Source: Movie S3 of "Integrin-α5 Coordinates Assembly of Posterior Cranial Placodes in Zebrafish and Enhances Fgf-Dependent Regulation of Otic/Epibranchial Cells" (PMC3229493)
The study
The authors film living zebrafish embryos in which precursors of cranial placodes (ectodermal thickenings that contribute to sensory organs and ganglia) carry GFP, track the cells, and test what the extracellular matrix receptor Integrin-α5 (itga5) does by knocking it down with a morpholino.

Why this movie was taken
It is the control, without the itga5 morpholino, for the part on the trigeminal placode. The embryo carries the transgene neuroD:EGFP; green marks neuroD-expressing cells, which the paper says include trigeminal precursors and, in the same recordings, precursors of the anterior lateral line. There is a single fluorescence panel, a dorsal view with anterior to the top, so the left and right sides of the head are both seen. Images were taken every 3 min on a Zeiss ApoTome microscope, from 11.5 to 14.0 hours post fertilization. No clock or scale bar is printed. Slanted black borders in some frames are image edges, not tissue.

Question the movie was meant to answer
How are the neuroD:EGFP cells on each side of the head arranged, and how, if at all, do their positions change over this period in a control embryo?

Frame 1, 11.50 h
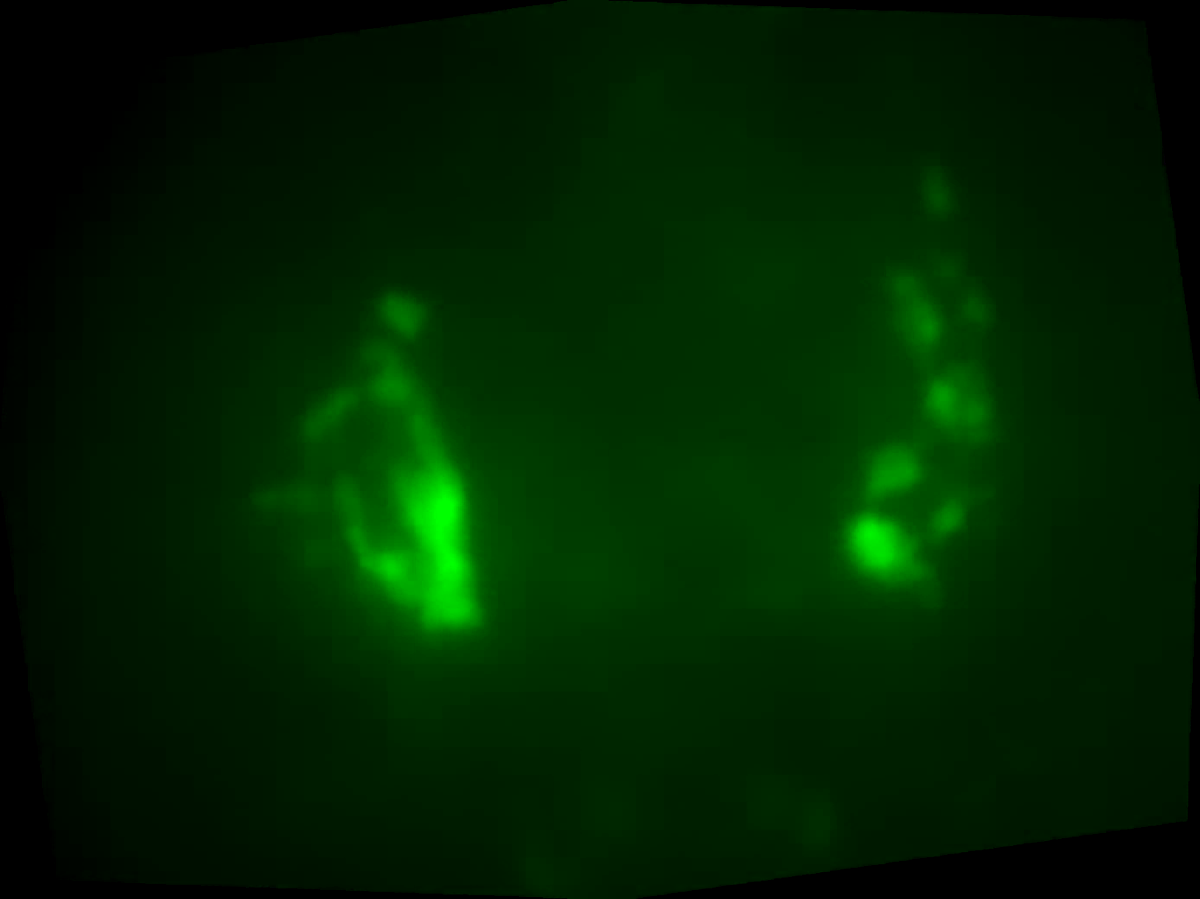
Trigeminal placode precursors flank the future brain as two elongated fields, in a roughly five-somite embryo whose neural plate is still folding inward. From other work, ectoderm beside the neural plate switches on neurogenin1 and then neuroD as cells commit to becoming sensory neurons, and scattered precursors gather into a compact ganglion on each side. Integrin-α5, paired with β1, binds fibronectin, so it could give such cells traction or guide their direction. This control shows how they behave with the receptor intact.

At this point neuroD:EGFP cells are already specified on both sides but not gathered into compact clusters. On the embryo's left, bright cells merge into a dense posterior-medial band, with dimmer cells trailing anteriorly and elongated strands, perhaps stretched cells or processes, lying laterally. On the right, separate cells form a loose anteroposterior chain, brightest at its posterior end. The brighter posterior cells have probably expressed neuroD longer or are packed more deeply; some may be anterior lateral line precursors, which this reporter cannot distinguish. The neural territory between the groups is almost unlabelled, except for very faint paired patches beside the midline, level with the cores and farther back, probably early hindbrain neurons. The left-right difference may be real variation, but a tilted head or uneven focus could also produce it.

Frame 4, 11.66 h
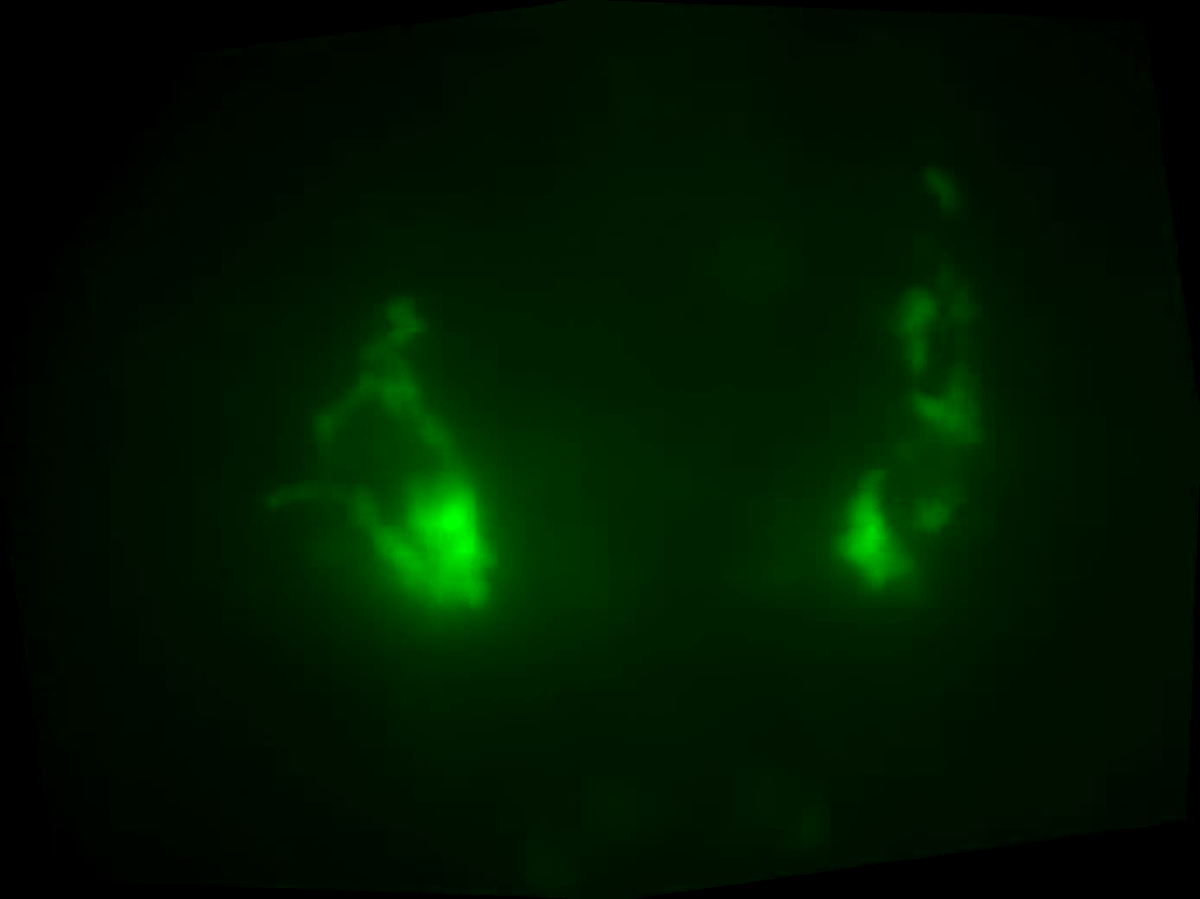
The precursors are beginning to gather locally on each side, by changing shape and closing gaps rather than by travelling far. On the embryo's right, the cell just anterior to the brightest posterior cell stretches toward it over several minutes, and the two end as one tapered group. On the left, the posterior-medial band becomes shorter and broader while the lateral strand closes in on it, nearly filling the space between them. The outlying lateral cells on both sides shift slightly toward the midline; the anterior cells largely hold position, so each field remains elongated.

Stretching followed by joining suggests active crawling or contact-mediated pulling, plausibly with integrin-α5 gripping fibronectin, though this control alone cannot test that. The small medial drift could also be passive, with ectoderm carried along as the neural plate converges. The last frame is dimmer and sharper, probably from a focus change, so the finer strands and lower GFP signal do not show new processes or falling neuroD expression.

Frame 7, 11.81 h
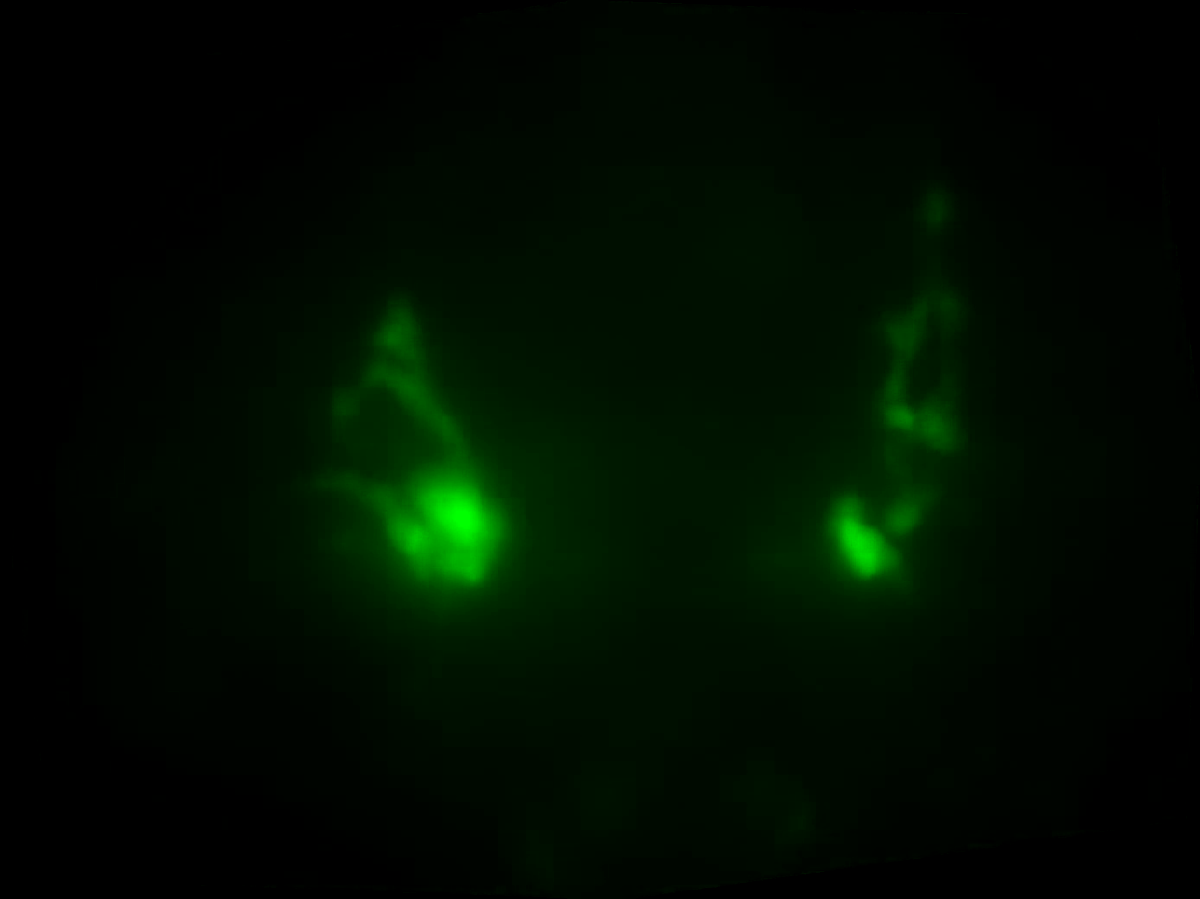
The precursors keep condensing, and the movement is now clearly toward the midline on both sides. Outlying lateral cells move furthest: the left lateral strand's visible tip and the right posterior lateral cell draw inward, while the dense groups' medial edges advance only slightly. Each field therefore narrows, and the opposite shifts on the two sides rule out simple drift of the whole embryo.

The right posterior group loses its tapered anterior end within the first minutes and becomes compact, as expected if the stretched cell retracted its rear after joining. Anterior to it, an elongated cell reaches posteriorly to its neighbour, making the chain more continuous. The left dense group shortens from its posterior edge and rounds up, but a narrow dim gap still separates it from the lateral cells, so their earlier joining was incomplete.

Lateral cells outpacing medial ones could reflect directed crawling or ectoderm converging passively with the neural plate; the individual shape changes suggest some active motility. Fading of the thin lateral tip may be focus loss.

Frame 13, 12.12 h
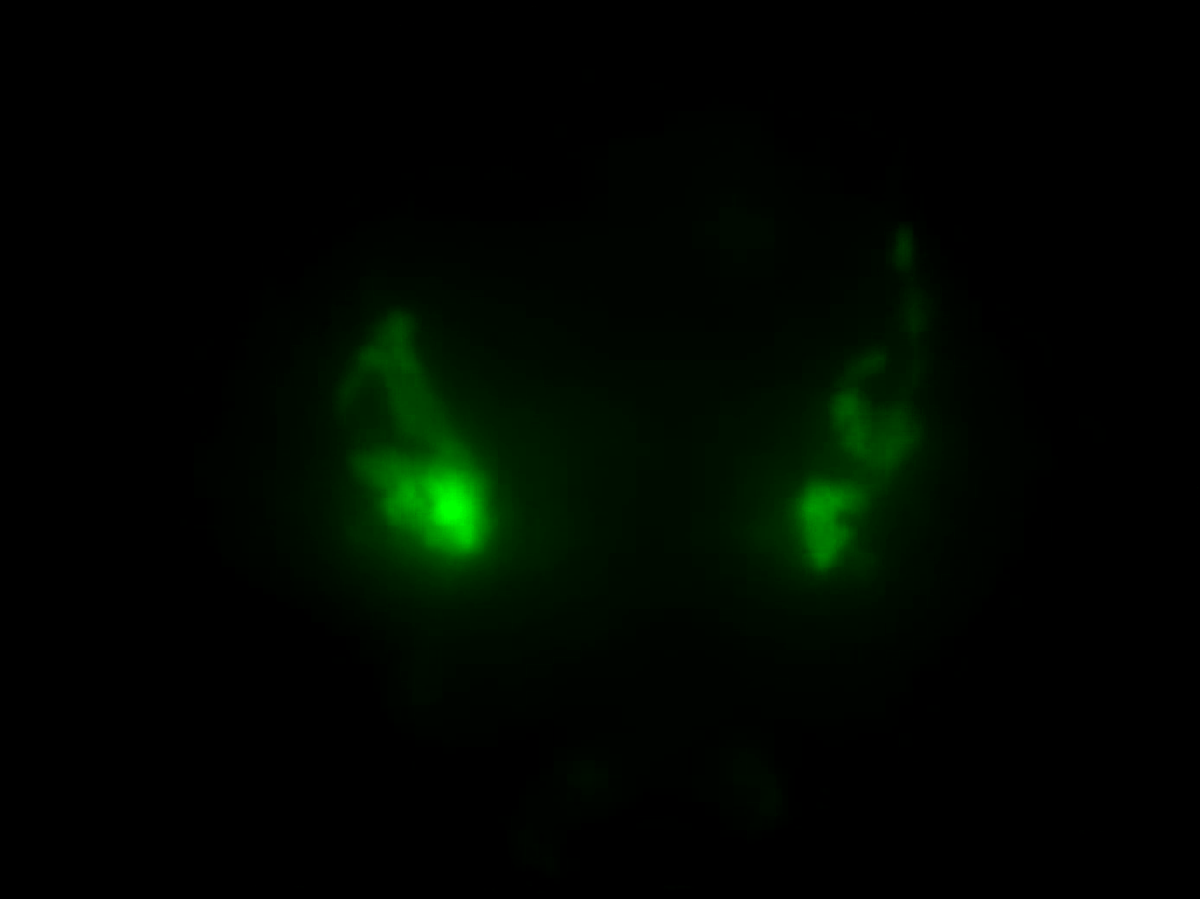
The precursors are now condensing along the head axis as well as toward the midline, so local groups are joining into larger ones. On the embryo's right, the small lateral cell draws against the anterior side of the posterior group by about 12.0 h, and the two then form one broader cluster. Middle-chain cells move medially and crowd into a curved group, closing much of the gap behind them. The most anterior cells, which earlier held position, now follow posteriorly and inward.

On the left, lateral cells close the remaining dim gap and merge with the dense group, while the anterior cells draw closer together. The dense group's medial edge does not advance; its slight lateral shift matches whole-embryo drift, which also exaggerates the right side's medial movement.

Peripheral cells converging on a nearly stationary core fits directed migration, with cell-cell adhesion probably holding arrivals, although converging ectoderm could still carry them. The right cluster's dimming is probably focus-related.

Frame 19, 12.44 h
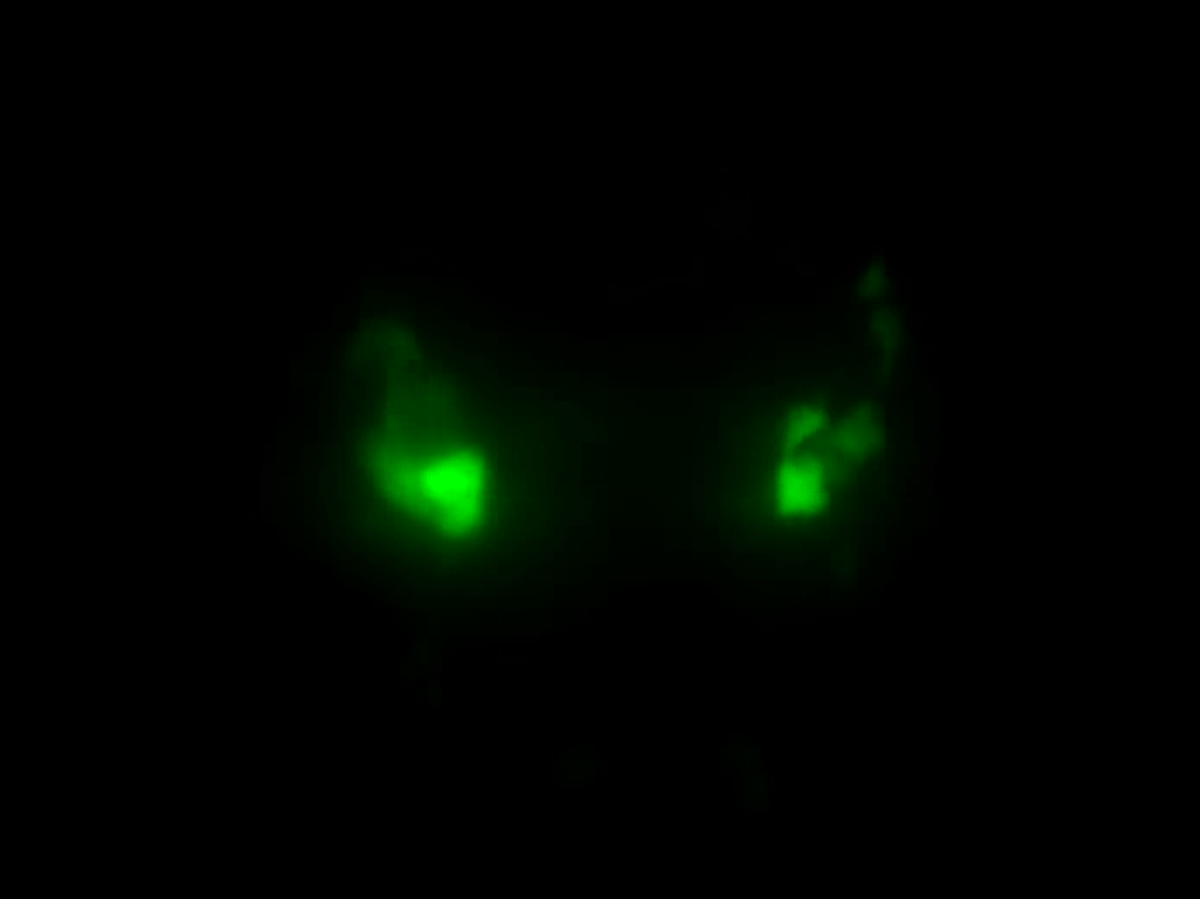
The precursors are now condensing mainly from the front of each field, onto cores that compact but barely travel. On the embryo's right, the posterior cluster pulls in its tapered rear by about 12.28 h and becomes a compact block; a dim spot stands apart behind its lateral side, probably a separate, weakly labelled cell. The medial cell of the middle chain withdraws its anterior extension, moves inward and touches the block by 12.44 h, while the two most anterior cells follow posteriorly and medially.

On the left, the anterior cells move back and the lateral cells draw in against an almost fixed medial edge, so the field shortens and narrows.

Faint labelled cells in the hindbrain and farther forward drift anteriorly together, and this whole-head drift accounts for most of the cores' forward movement. The anterior cells move backward against it, which neural convergence toward the midline alone would not explain. Attraction to the core, or adhesion-driven compaction with crawling on matrix, is more likely; in the zebrafish olfactory placode, cells at the ends of the field converge actively (PMC5561127). Core brightening through 12.39 h may reflect accumulating EGFP or tighter packing, but the last frame dims as a whole, so the fading anterior cells do not show falling neuroD expression.

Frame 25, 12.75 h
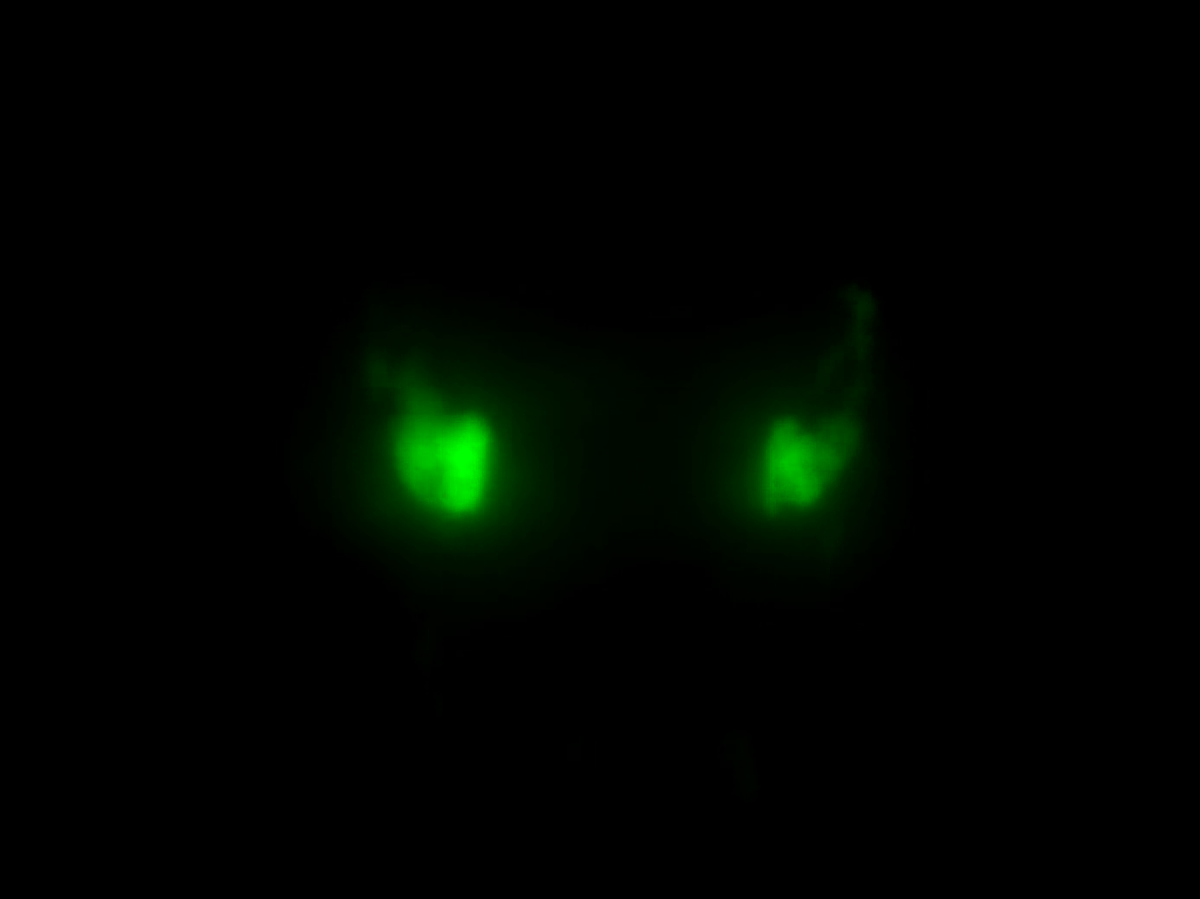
The precursors are shifting from loose fields to one compact cluster per side, the likely forerunner of each ganglion. On the embryo's right, the medial and lateral middle-chain cells press against the posterior block and their gaps narrow steadily, leaving only an anterior notch by 12.75 h. The two most anterior cells move posteriorly and inward; from about 12.70 h, thin strands span much of the gap between them and the cluster. These are probably stretched cell bodies or protrusions, as crawling cells would make, rather than axons. The dim cell behind the right cluster stays separate.

On the left, the dim anterior sheet shrinks to a narrow tail as its cells move back and the dense core grows forward to meet them; the core's posterior edge advances mostly with the drift of the whole head. The lateral edge moves inward much more than the medial edge, so compaction dominates.

The clusters also approach each other slightly. Neural convergence may carry them, although the faint hindbrain cells nearest the midline keep their spacing, so that level shows no matching convergence. The left core brightens through 12.70 h, consistent with packing or EGFP accumulation; the final dimming affects the whole field and reveals internal boundaries.

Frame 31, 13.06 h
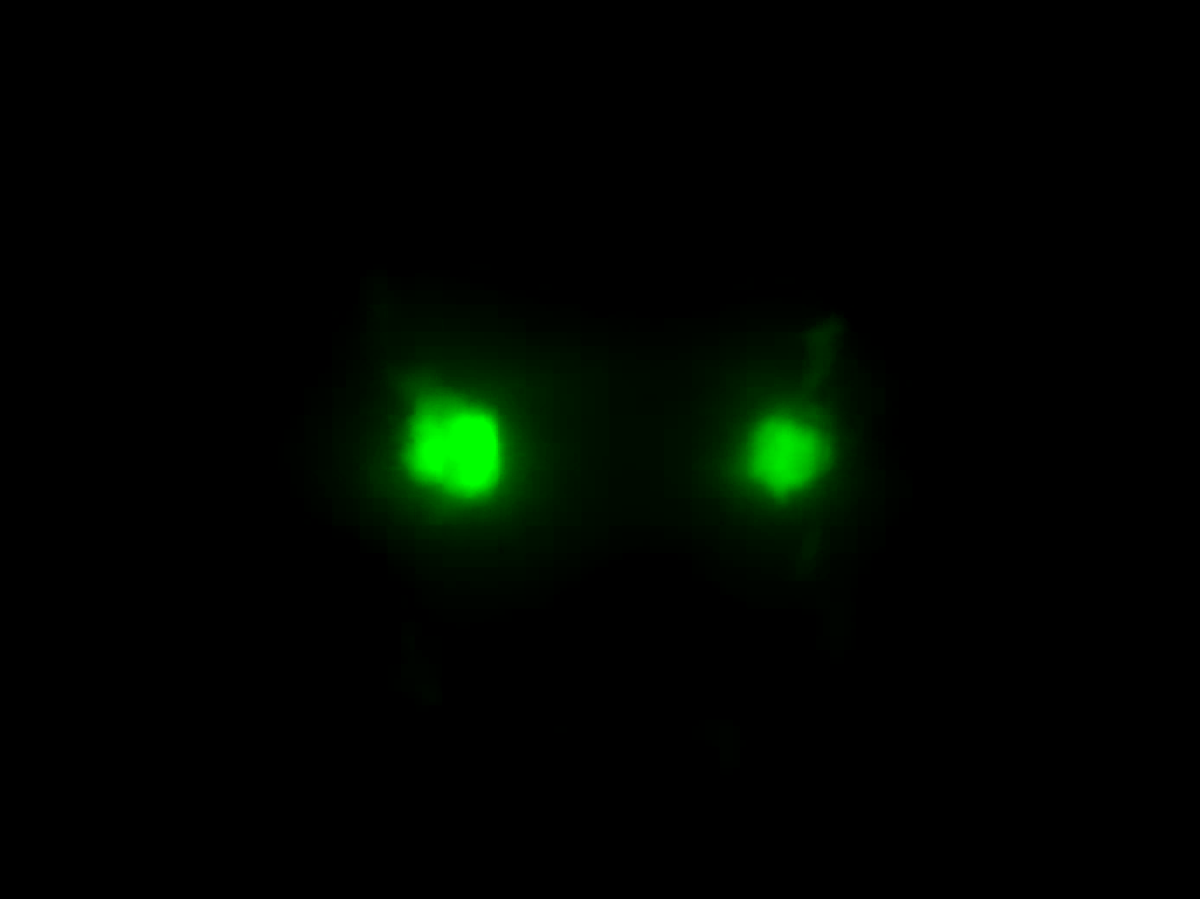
The precursors are finishing local compaction, and each cluster now also moves toward the midline largely as a unit. On the embryo's right, cells fill the anterior notch by about 12.91 h and the lateral arm draws in, leaving a rounded cluster by 13.01 h. Cell-cell adhesion and cortical tension probably drive this rounding by minimising free surface.

The two right anterior strands become one by about 12.80 h, then shorten and thicken as their anterior end moves posteriorly and inward. This supports stragglers crawling in, rather than growing axons. On the left, the anterior tail thins and then shrinks to a short stub, but a much fainter streak remains ahead of it, perhaps another straggler or a process.

Medial and lateral edges now advance more similarly, so the narrowing gap between clusters could reflect transport by surrounding tissue or collective migration. The inner hindbrain cells farther back still do not converge, so transport would have to be local to the clusters' level. Both cores brighten, consistent with packing or EGFP accumulation. The dim cell behind the right cluster elongates into a faint strand that now lies close to the cluster; it could be a late joiner or a cell extending a process.

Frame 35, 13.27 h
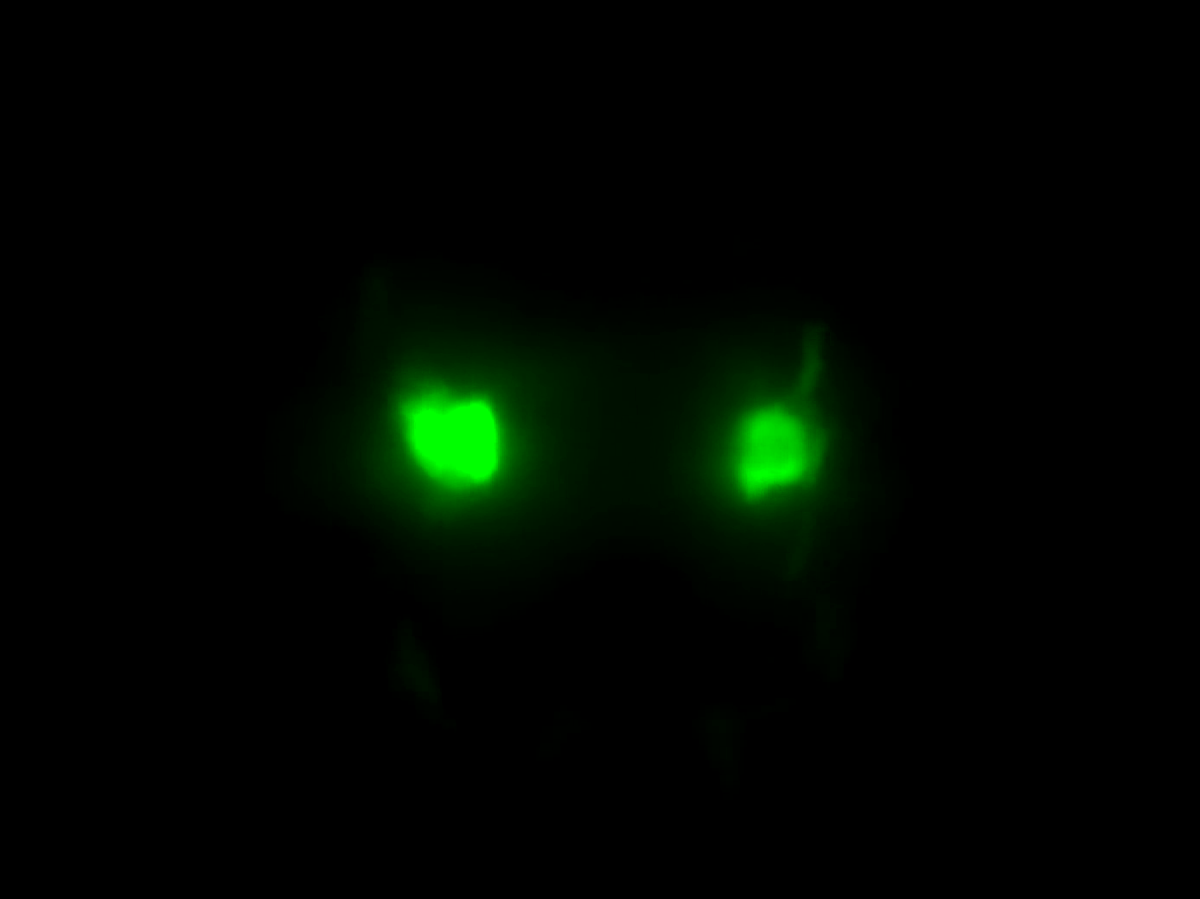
The gathered precursors are now mostly rearranging inside compact clusters, while dim neuroD:EGFP cells farther back become easier to see. On the embryo's right, the rounded cluster becomes squarer, and from about 13.17 h its posterior-medial corner brightens and points outward. This could be cells shifting or protruding within the group, or bright cells rising into focus. Its anterior straggler stays attached and swings inward but shortens little, so its entry has slowed. On the left, the posterior edge moves slightly forward with the whole head and the anterior stub broadens into the anterolateral corner, as if the last cells are being absorbed.

The gap between clusters narrows only slightly, mostly because the right cluster moves inward, so midline transport is now weak.

The patches behind the clusters are not all new: the pair nearest the midline, probably hindbrain neurons, has been faintly labelled since the start, and the left lateral patch since about 12.0 h. The lateral pair now more than doubles in brightness while the clusters gain less than a tenth, which fits rising neuroD expression, although focus could contribute. These may be anterior lateral line precursors, but from other work some neurogenin1-positive cells in a similar position, anterior to the ear placode, enter the ear instead (PMC5476427).

